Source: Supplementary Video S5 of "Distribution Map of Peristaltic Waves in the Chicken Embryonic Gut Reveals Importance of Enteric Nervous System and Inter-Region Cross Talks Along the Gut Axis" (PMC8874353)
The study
The authors dissect guts from chicken embryos, film their spontaneous movements in a dish with no food inside, and map the contraction waves along the gut with kymographs.

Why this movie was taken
It compares the same embryonic day 12 (E12) specimen before and after surgery. A title card introduces the hindgut with the cloaca (the posterior-end tissue) attached; the later part shows it after the cloaca and surrounding tissue were cut away with micro-scissors. In the last part the long pale tube is the hindgut and the separate mass at the right is taken to be the cloaca with its surrounding tissue. Fine needles hold the tissue. No marker or dye is described; this is ordinary stereomicroscope imaging in warm culture medium (38.5°C), two frames per second. Each full recording lasted 10 min after 10 min of rest; the clip may show only part. Clock in min:sec; "×20" is probably playback speed. White arrows were added by the authors. No scale bar is seen in the frames checked.

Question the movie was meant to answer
How do the hindgut and the cloaca each move, and does separating them change the movement of either?

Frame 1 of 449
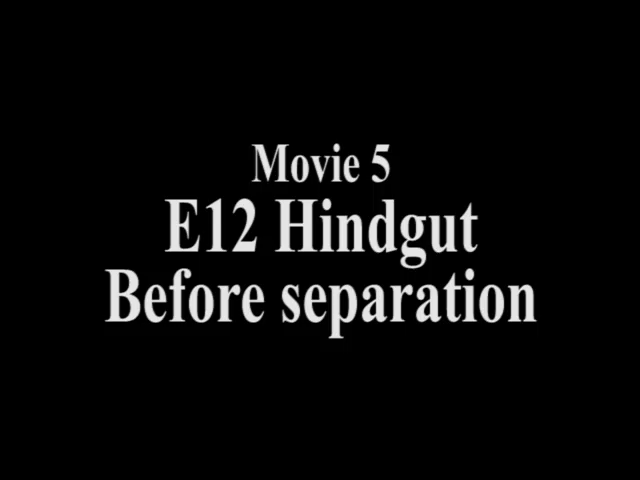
The embryonic chicken hindgut is a muscular tube ending at the cloaca, the chamber shared by the gut, urinary and genital tracts. From other work on chick gut, by E12 circular smooth muscle has been contracting for days, longitudinal muscle is forming outside it, and neural crest-derived enteric neurons have colonised the whole tube. Early gut waves are largely myogenic: calcium-driven excitation passes between coupled muscle cells, and each active ring narrows the tube as the wave travels. Interstitial cells of Cajal and enteric neurons add pacing and coordination as they mature. With no food inside, movement here must be spontaneous rather than triggered by a bolus.

The experiment asks whether the cloaca and hindgut drive each other. If the cloaca starts hindgut waves, cutting it away should abolish or change them; if each has its own pacemaking activity, both should keep moving. Cutting also removes mechanical pulling, so passive tugging must be told apart from true contraction.

At this moment the frame holds only the title card, announcing the E12 hindgut "before separation". No tissue is visible, so the coming section is the intact baseline, and its rhythm, wave direction and coupling cannot yet be judged.

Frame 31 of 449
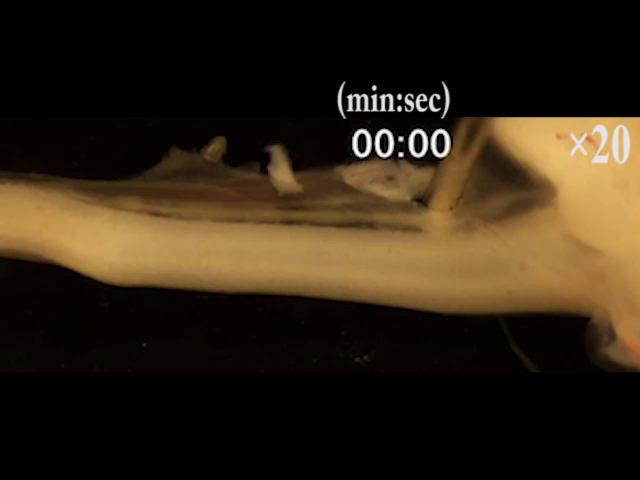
The hindgut is still one continuous organ with its posterior end: the pale tube runs without a break into the bulky tissue taken to be the cloaca and its surroundings. Muscle excitation, nerve signals and mechanical pull could therefore all cross the junction in either direction. The mesentery is also still attached along one side, with reddish streaks that are probably blood vessels. A pale cord running parallel to the gut there may be the nerve of Remak, a ganglionated nerve that in birds follows the hindgut and links to its enteric neurons, though nothing here labels it.

The clock reads 00:00, so this is the starting posture. Most of the tube is evenly wide, with no sharp constricted ring. It narrows and bends away from the cloaca, but one still view cannot tell local muscle tone from the tube's resting shape. The needle near the cloacal end partly fixes the tissue, so movement there may be damped.

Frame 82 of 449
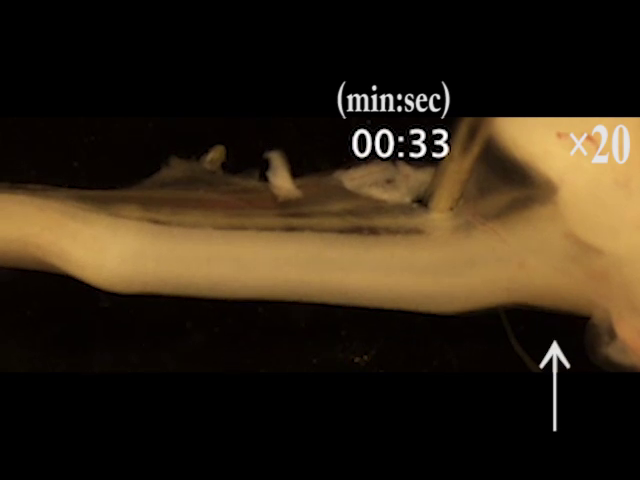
The hindgut muscle sends one contraction wave toward the cloaca, so this wave did not start in the cloaca. By 00:16 a shallow narrowing is clear just past the bend; it reaches mid-tube by 00:22, the needle region by about 00:29, and the start of the cloacal junction at 00:33, just short of the authors' arrow. The wall behind it widens again, so each segment of circular muscle contracts briefly and then relaxes. Passive tugging would shift the tube as a whole rather than move a narrowing along it.

Excitation probably passes between coupled smooth muscle cells, with each segment shortening as calcium rises; in younger chick guts (E7 and E9) such waves persist when nerve firing is blocked with tetrodotoxin (PMC5319669). Its start may lie near or beyond the bend. The narrowing seems to slow somewhat toward the cloaca.

The cloacal mass shows no clear contraction beforehand. Whether the narrowing at the junction is only the arriving wave, or also cloacal muscle responding, needs the following seconds.

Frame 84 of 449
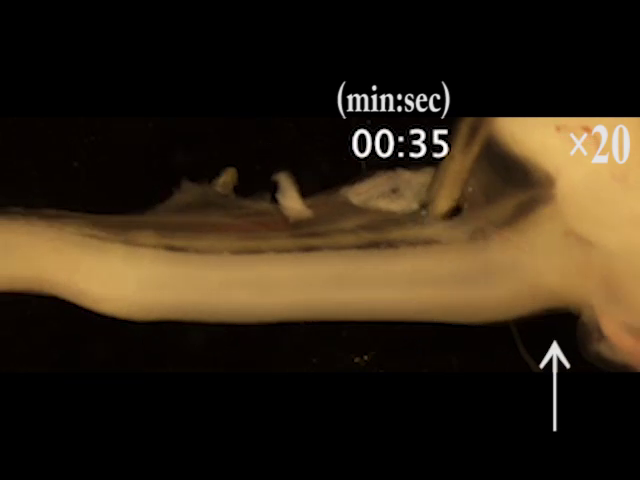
The posterior end now contracts and draws the hindgut and the cloacal side toward each other. From 00:33 to 00:35, as the ring enters the narrow neck, the bend, the straight tube and the mesentery attached to it all shift toward the cloaca and sideways, away from the mesenteric side, faster in the second half of the interval. The soft lobe on the cloacal side of the junction moves the opposite way, toward the tube, by about one-sixth of the tube's width, as far as the tube itself moves lengthwise. The needle stays put and the upper cloacal mass shifts much less, so the preparation has not simply drifted. Mid-tube width barely changes, which marks the tube's movement as passive displacement rather than a new ring of circular contraction.

Two sides closing on each other place the shortening muscle between them, in the neck or the nearby cloacal wall, rather than along the whole tube. In other E12 chick guts, sudden pulls on the hindgut are attributed to acute cloacal contraction as a wave arrives (PMC10245550), but longitudinal muscle in the last stretch of hindgut could contribute here. The order fits a hindgut wave triggering the posterior end, although one event could be coincidence.

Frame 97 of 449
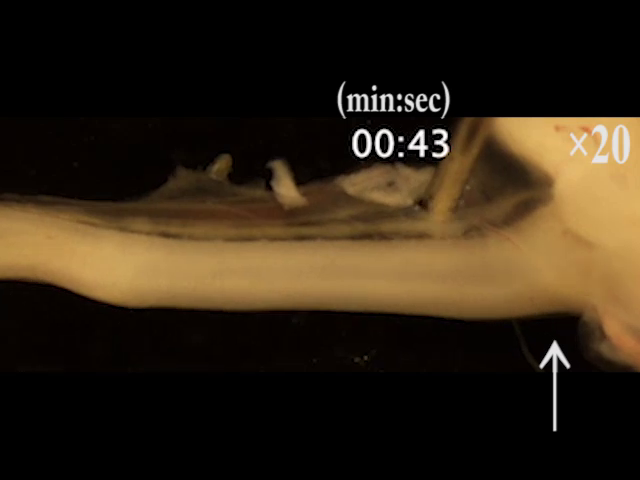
The posterior muscle finishes its contraction and relaxes, letting the hindgut recoil. The pull peaks around 00:35–00:37, when the bend and mesentery are displaced furthest. From about 00:39 they move back, away from the cloaca and toward the mesenteric side, and by 00:43 they have passed their 00:35 position. The lobe on the cloacal side also reaches its greatest shift toward the tube at 00:36–00:37 and then slides back in step with them, so both sides of the junction unload together. The pull built up within about two seconds, while the return is still going at 00:43. That fits muscle tension falling as calcium is cleared and myosin is dephosphorylated, with the stretched gut wall and mesentery probably supplying the restoring force.

The neck at the junction also lengthens again. Mid-tube and the narrower segment beyond the bend keep their widths, which argues against a new circular wave and supports passive recoil.

This full pull-and-release makes a transient contraction at or beside the junction more convincing, but does not separate cloacal muscle from the last stretch of hindgut.

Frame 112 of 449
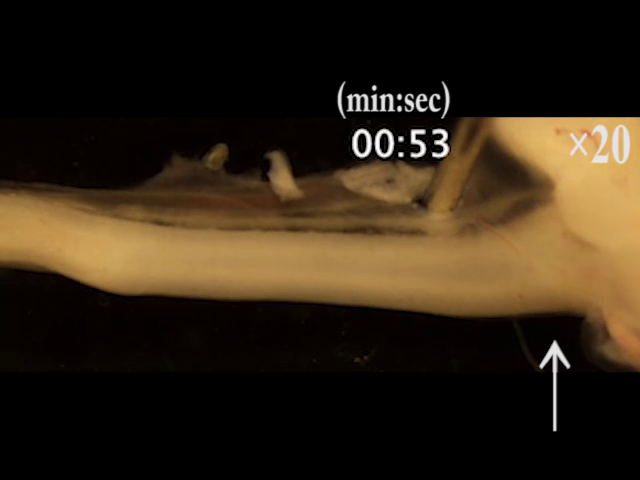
The hindgut is between contractions: no ring crosses the tube, while slow recoil from the posterior pull continues and fades. The bend and its mesentery drift toward the mesenteric side and slightly away from the cloaca, fastest from 00:43 to 00:47 and more slowly afterward. Movement is large at the bend and small at the junction, so the tube swings about its held posterior end. On the other side of the junction, the soft lobe drifts slowly away from the tube over the same seconds, so the cloacal side is still unloading too. Mid-tube width hardly changes. This slowing drift fits residual muscle tension decaying while stretched wall and mesentery recoil against tissue and fluid drag, extending the relaxation beyond the six seconds or so already seen.

Neither the cloacal mass nor the junction shows a new contraction of its own in this pause. The muscle may be refractory or awaiting the next pacemaker excitation, which this view cannot distinguish. The wall beyond the bend moves smoothly with the rest of the tube, so no new wave has begun there.

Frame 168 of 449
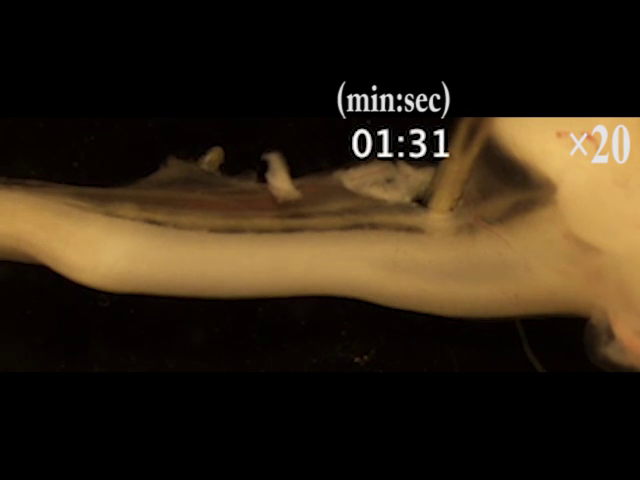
The hindgut ends its pause by sending a second contraction wave toward the cloaca. After about 25 seconds with little movement, the lower wall beyond the bend draws in slightly by 01:18. A clear narrowing lies just past the bend at 01:24 and has reached mid-tube by 01:31, while the wall behind it widens again. This repeats the first wave's route at roughly similar speed, about 68 seconds after the first wave occupied a similar position, so the excitation probably again arises near or beyond the bend.

The cloacal side shows no contraction before or during this approach; its lobe only creeps a little further from the tube as it finishes recoiling. That strengthens the case that the hindgut can start a wave without a visible cloacal contraction first. Hidden cloacal activity or nerve signals remain possible. The long pause may reflect slow pacemaker recovery, though two waves cannot establish a rhythm. Whether the posterior end pulls again when the wave arrives will test their coupling.

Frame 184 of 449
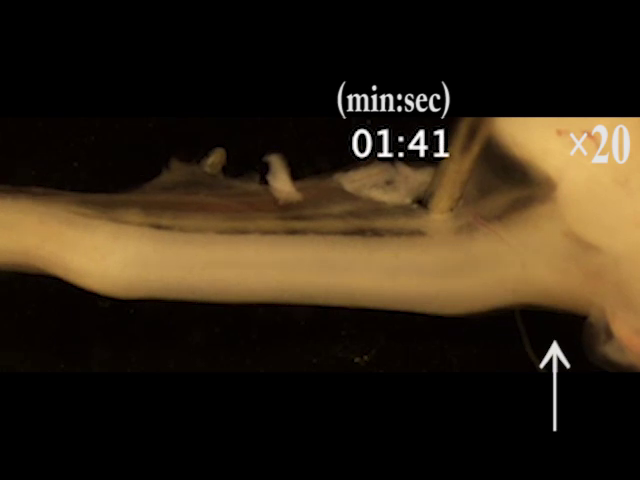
The second hindgut wave completes its run to the cloacal junction, and the posterior pull seems to be starting again as it arrives. The narrowing passes the needle region around 01:36 and is in the neck at the junction by 01:41, where the authors' arrow marks it. The tube behind it regains its width, so circular muscle is relaxing in sequence. The arrival comes about 68 seconds after the first, matching the spacing measured upstream, so both waves took a similar time to travel, about 13–14 seconds from just past the bend to the needle.

A darker patch in the tube ahead of the wave shrinks toward the cloaca and fades as the ring passes. It may be a fluid-filled lumen or thinner wall being squeezed, though neither is labelled.

Between 01:39 and 01:41 the bend shifts away from the mesenteric side, the same sideways direction as the first pull, and the lobe on the cloacal side begins to edge toward the tube. The cloacal mass shows no clear earlier contraction. A repeated order of wave then pull makes coincidence less likely, but the following seconds must show whether the pull develops fully.

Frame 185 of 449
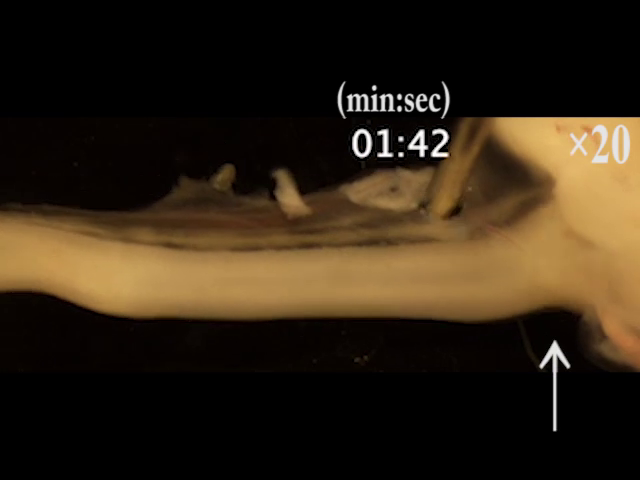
The posterior muscle now pulls strongly on the hindgut, so the second wave, like the first, is followed by a sudden contraction at the cloacal end. Within about a second the bend and mesentery swing away from the mesenteric side and move toward the cloaca, much faster than the slight shift before 01:41. The swing is largest at the bend and small near the junction, and mid-tube width hardly changes, so most of the tube is being carried rather than contracting circularly.

Near the arrow, the wide hindgut moves closer to the cloaca and the neck shortens, while the soft lobe on the cloacal side jumps toward the tube by a similar distance. The two sides close on each other again, which points to lengthwise muscle force at or beside the junction. The needle hardly moves and a dark gap opens beside it as tissue is dragged past, so this is not drift of the dish.

Two wave-then-pull sequences about 68 seconds apart suggest that the arriving excitation triggers the posterior muscle. They do not show whether that muscle lies in the cloaca or the last stretch of hindgut.

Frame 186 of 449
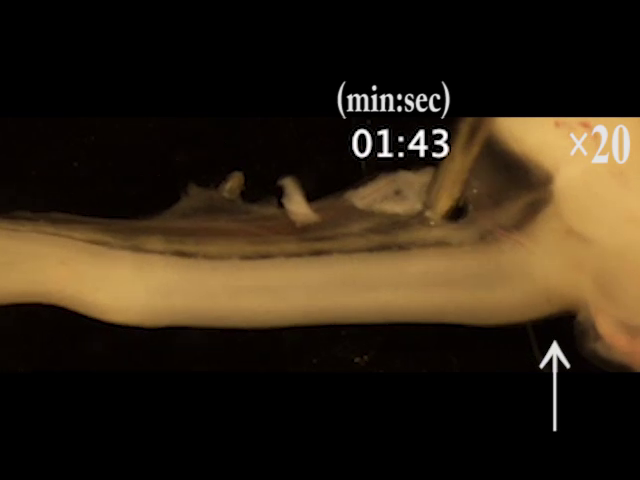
The posterior muscle is still shortening, but the second pull is already slowing and close to its peak. In this second the bend and its mesentery again shift toward the cloaca and away from the mesenteric side, by only about half the sideways distance of the second before. The contraction is therefore abrupt, with most of its shortening done in about two seconds.

The movement toward the cloaca is similar from the bend to the needle region, and the tube between keeps its width, so this stretch is carried almost as a unit. The wide hindgut crowds further into the neck while the lobe on the cloacal side keeps moving to meet it, which places most of the lengthwise shortening at or near the junction rather than along the whole longitudinal muscle layer.

The sideways swing grows with distance from the cloaca. The dark gap on the cloacal side of the needle also widens, as if tissue were being dragged past it. The needle, holding tissue on the mesenteric side, probably acts as a pivot, so some of the sideways motion may come from pinning rather than one-sided contraction. The muscle may still be in the last hindgut or the cloaca.

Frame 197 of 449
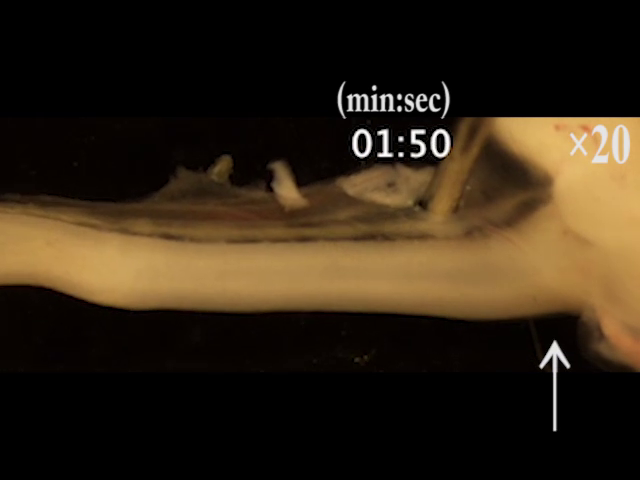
The posterior muscle reaches its peak force and then lets go, completing a second wave-then-pull cycle. The bend moves only slightly further from the mesenteric side until 01:44–01:45, then reverses from about 01:46. By 01:50 it has swung well past its 01:43 position, toward the mesenteric side and away from the cloaca. The pull began as the ring entered the neck and peaked about two to three seconds later, much as in the first cycle, so the response follows arrival with almost no pause.

Mid-tube width stays almost constant, so the return is again recoil as muscle tension falls, not a new circular wave. The gap beside the needle, stretched open during the pull, closes by about 01:50, which supports unloading of the tissue around this anchor.

The upper cloacal mass moves little, but the lobe beside the junction, drawn toward the tube at the peak, is about halfway back by 01:50. Matching release on both sides again puts the force at or beside the junction. The repeated timing strengthens hindgut-to-posterior coupling, but muscle excitation, nerve signals or stretch could carry it, and the contracting muscle's exact location stays unresolved.

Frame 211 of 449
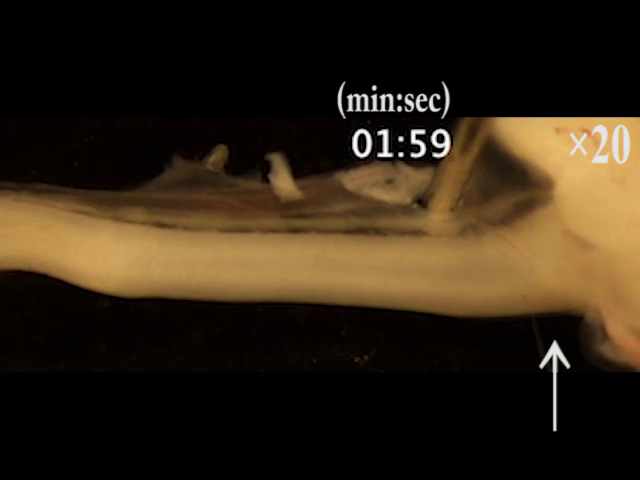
The hindgut is back in its quiet phase: the posterior muscle has mostly let go, and the tube is settling under passive recoil with no new circular contraction. From 01:50 to about 01:55 the bend and its mesentery keep swinging toward the mesenteric side and slightly away from the cloaca, then move much more slowly to 01:59. The tube near the junction hardly shifts, and width stays nearly constant along the straight part and just beyond the bend, so this is again a swing about the held posterior end.

The slowing comes about 68 seconds after the same phase of the first cycle, so the relaxation repeats as closely as the wave and pull did. That probably reflects the last muscle tension decaying while stretched tissue pulls back against viscous drag.

The cloacal mass shows no clear contraction of its own. Its visible activity so far remains confined to the period after a wave arrives, although weak or internal contractions could be missed.

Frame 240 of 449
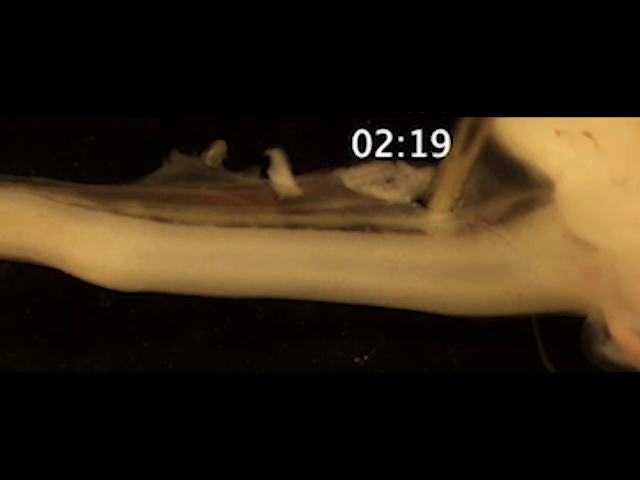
The hindgut stays in its quiet phase: for about 20 seconds no contraction ring crosses the tube and the posterior end does not pull. The bend and mesentery creep slowly and steadily toward the mesenteric side, while the junction and cloacal mass hardly move and mid-tube width holds. The stretched tissue is probably still settling as residual muscle tension fades.

Beyond the bend, the lower wall moves inward a little more than the upper wall, so this segment may be narrowing slightly. That could be circular muscle tone slowly rising before another wave, or the tube tilting as it swings; no ring has formed.

This silence fits the earlier timing: if the 68-second spacing held, the next wave would not appear just past the bend until about 02:32. The on-screen labels are fading, so the intact section may end before that prediction can be tested. In this clip, then, the intact baseline is two waves, each followed by a posterior pull, with no visible cloacal contraction between them.

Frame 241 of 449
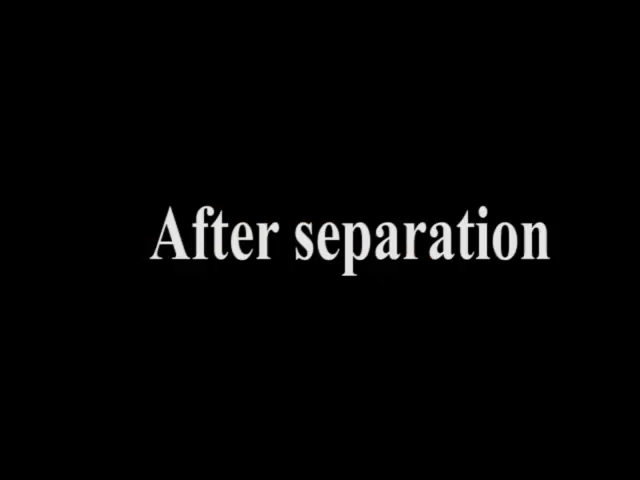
The intact hindgut baseline ends here, at 02:19, before a third wave could test the roughly 68-second spacing. The card now announces the same specimen after separation. No tissue is visible and the cutting itself is not shown.

The surgery breaks every route by which the hindgut could have triggered the posterior pull: coupled smooth muscle, nerve fibres crossing the junction and mechanical stretch. If hindgut muscle starts its own waves, as both intact waves suggested, they should still travel toward the cut end. If the pull came from cloacal muscle, the tube should no longer be dragged. If the last hindgut segment made it, some lengthwise shortening should remain. A cloaca that contracts alone would show pacemaking of its own, perhaps with a timing unrelated to hindgut waves.

Cutting can also injure and depolarise muscle near the wound, although the 10-minute rest should let some of that subside, so a changed rhythm would not by itself prove lost cloacal input.

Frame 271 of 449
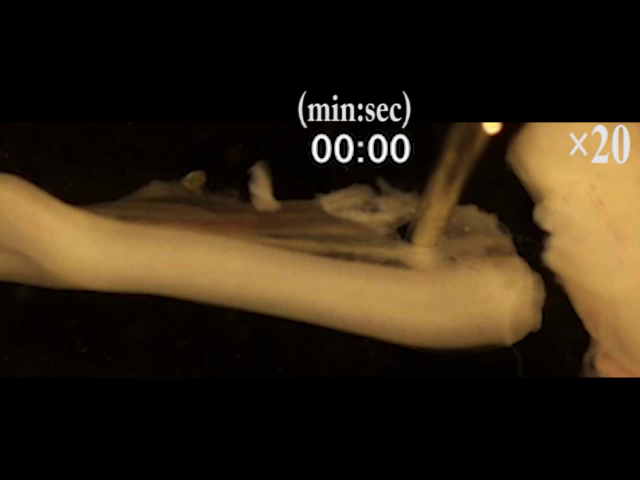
The hindgut now stands as an isolated tube: its cut posterior end is separated from the presumed cloacal mass by a gap. Direct spread of excitation between muscle cells and nerve conduction through the severed wall should be interrupted. A faint thread near the mesenteric edge may still span the gap, but it looks too fine to transmit much force. The mesentery and the pale cord beside the gut remain, so local nerve input to the hindgut may survive.

The clock restarts at 00:00, and this single view shows a resting shape, not movement. The tube is fairly even in width with no sharp contraction ring. Its blunt end carries a crease and a raised rim, probably where the severed wall has retracted or turned outward.

The narrow neck seen before surgery is no longer evident. It may have relaxed, or the cut may have left part of it with the cloaca, so losing the posterior pull would not by itself identify cloacal muscle as its source.

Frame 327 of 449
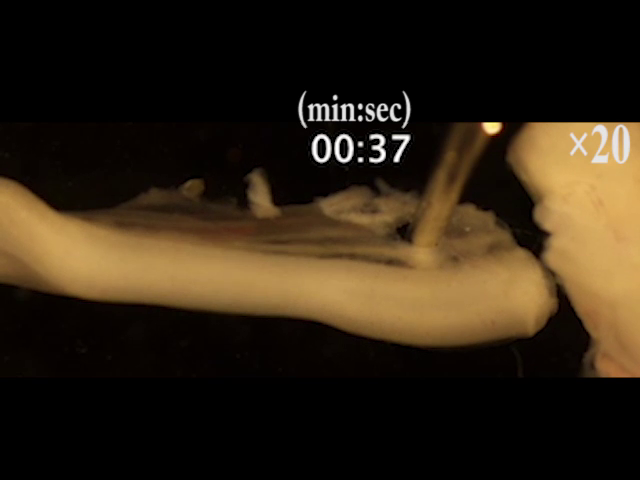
The isolated hindgut sends a contraction wave toward its cut end, so starting a wave here does not require continuity with the cloaca. A faint narrowing near the bend at 00:24 becomes clear between the bend and mid-tube at 00:30 and reaches mid-tube by 00:37, while the wall behind it widens. Its direction matches the intact waves but it travels about a quarter more slowly. Excitation again seems to arise near or beyond the bend and spread through the hindgut's own coupled muscle, perhaps aided by surviving local nerves; lost tension or altered excitability could slow it.

The cut end creeps toward the cloacal mass, only slightly before the ring is clear and faster once the ring is travelling. Most of this advance is therefore probably tissue or lumen contents squeezed forward by circular muscle, with some relaxation of longitudinal muscle possible. The near-stationary cloacal mass shows no clear contraction.

The gap has almost closed, so light contact could transmit some force. The ring has not yet reached the cut end, leaving the posterior pull untested.

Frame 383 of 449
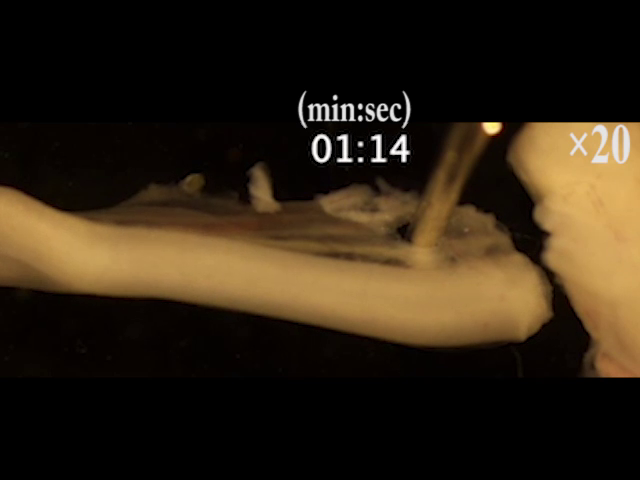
The isolated hindgut carries its wave to the cut end, then relaxes without the strong pull that followed both intact waves. The narrowing passes the needle region at about 00:44 and reaches the last segment around 00:47. It takes about 18 seconds from just past the bend to the needle, against 13–14 seconds when intact.

The cut end bulges toward the cloacal mass until about 00:45, then draws back as the ring arrives, mostly from 00:47 to 00:53, losing all it had gained, roughly one-sixth of the tube's width. It later creeps partway out again. The tissue just inside the end moves much less lengthwise, so this is probably circular muscle squeezing and then closing the end, with weak longitudinal shortening or recoil. The bend and mesentery are not dragged toward the cloaca; the mesentery only settles back to rest by 00:49 from a small swing as the ring passed. Most of the intact pull therefore depended on the removed cloaca, or on neck tissue left with it, although cutting injury could also weaken the end.

The cloacal mass stays still, showing no independent contraction. By 01:14 the segment beyond the bend narrows a little, possibly heralding another wave, but no travelling ring has formed.

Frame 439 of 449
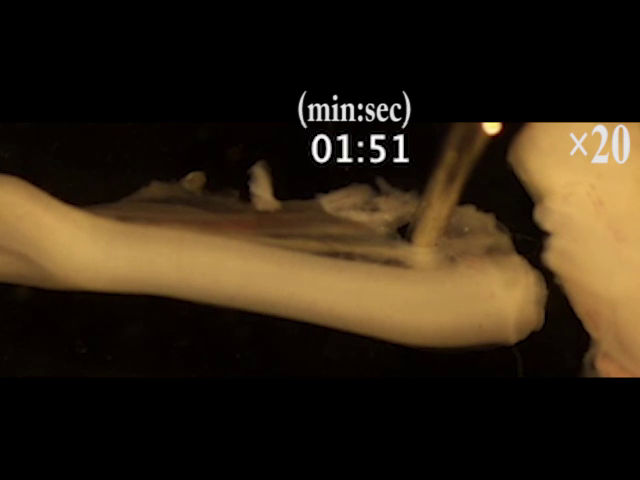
The isolated hindgut sends a second wave to its cut end, so it can generate activity repeatedly without the cloaca. The slight narrowing at 01:14 was probably its onset: a clear ring lies between the bend and mid-tube at 01:20, is at mid-tube by 01:27, and reaches the last segment around 01:37, with the wall widening again behind it. It repeats the slower pace of the first isolated wave. It follows that wave by 50–51 seconds all along the tube, shorter than the intact 68, but one interval cannot show that surgery changed the pacing.

The cut end again bulges outward ahead of the ring and then draws back from about 01:38 to 01:46, as the ring arrives. This fits circular muscle squeezing the open end, with terminal longitudinal muscle perhaps adding weak shortening. The bend tilts toward the mesenteric side after the ring passes, and the mesentery makes only a small swing and returns.

The strong pull is absent again and the cloacal mass stays still. Together these suggest that hindgut waves normally trigger posterior contraction. Injury to either cut surface remains an alternative, although in other experiments isolated chick cloacae mostly fall quiet yet still contract when stimulated with light (PMC10245550).

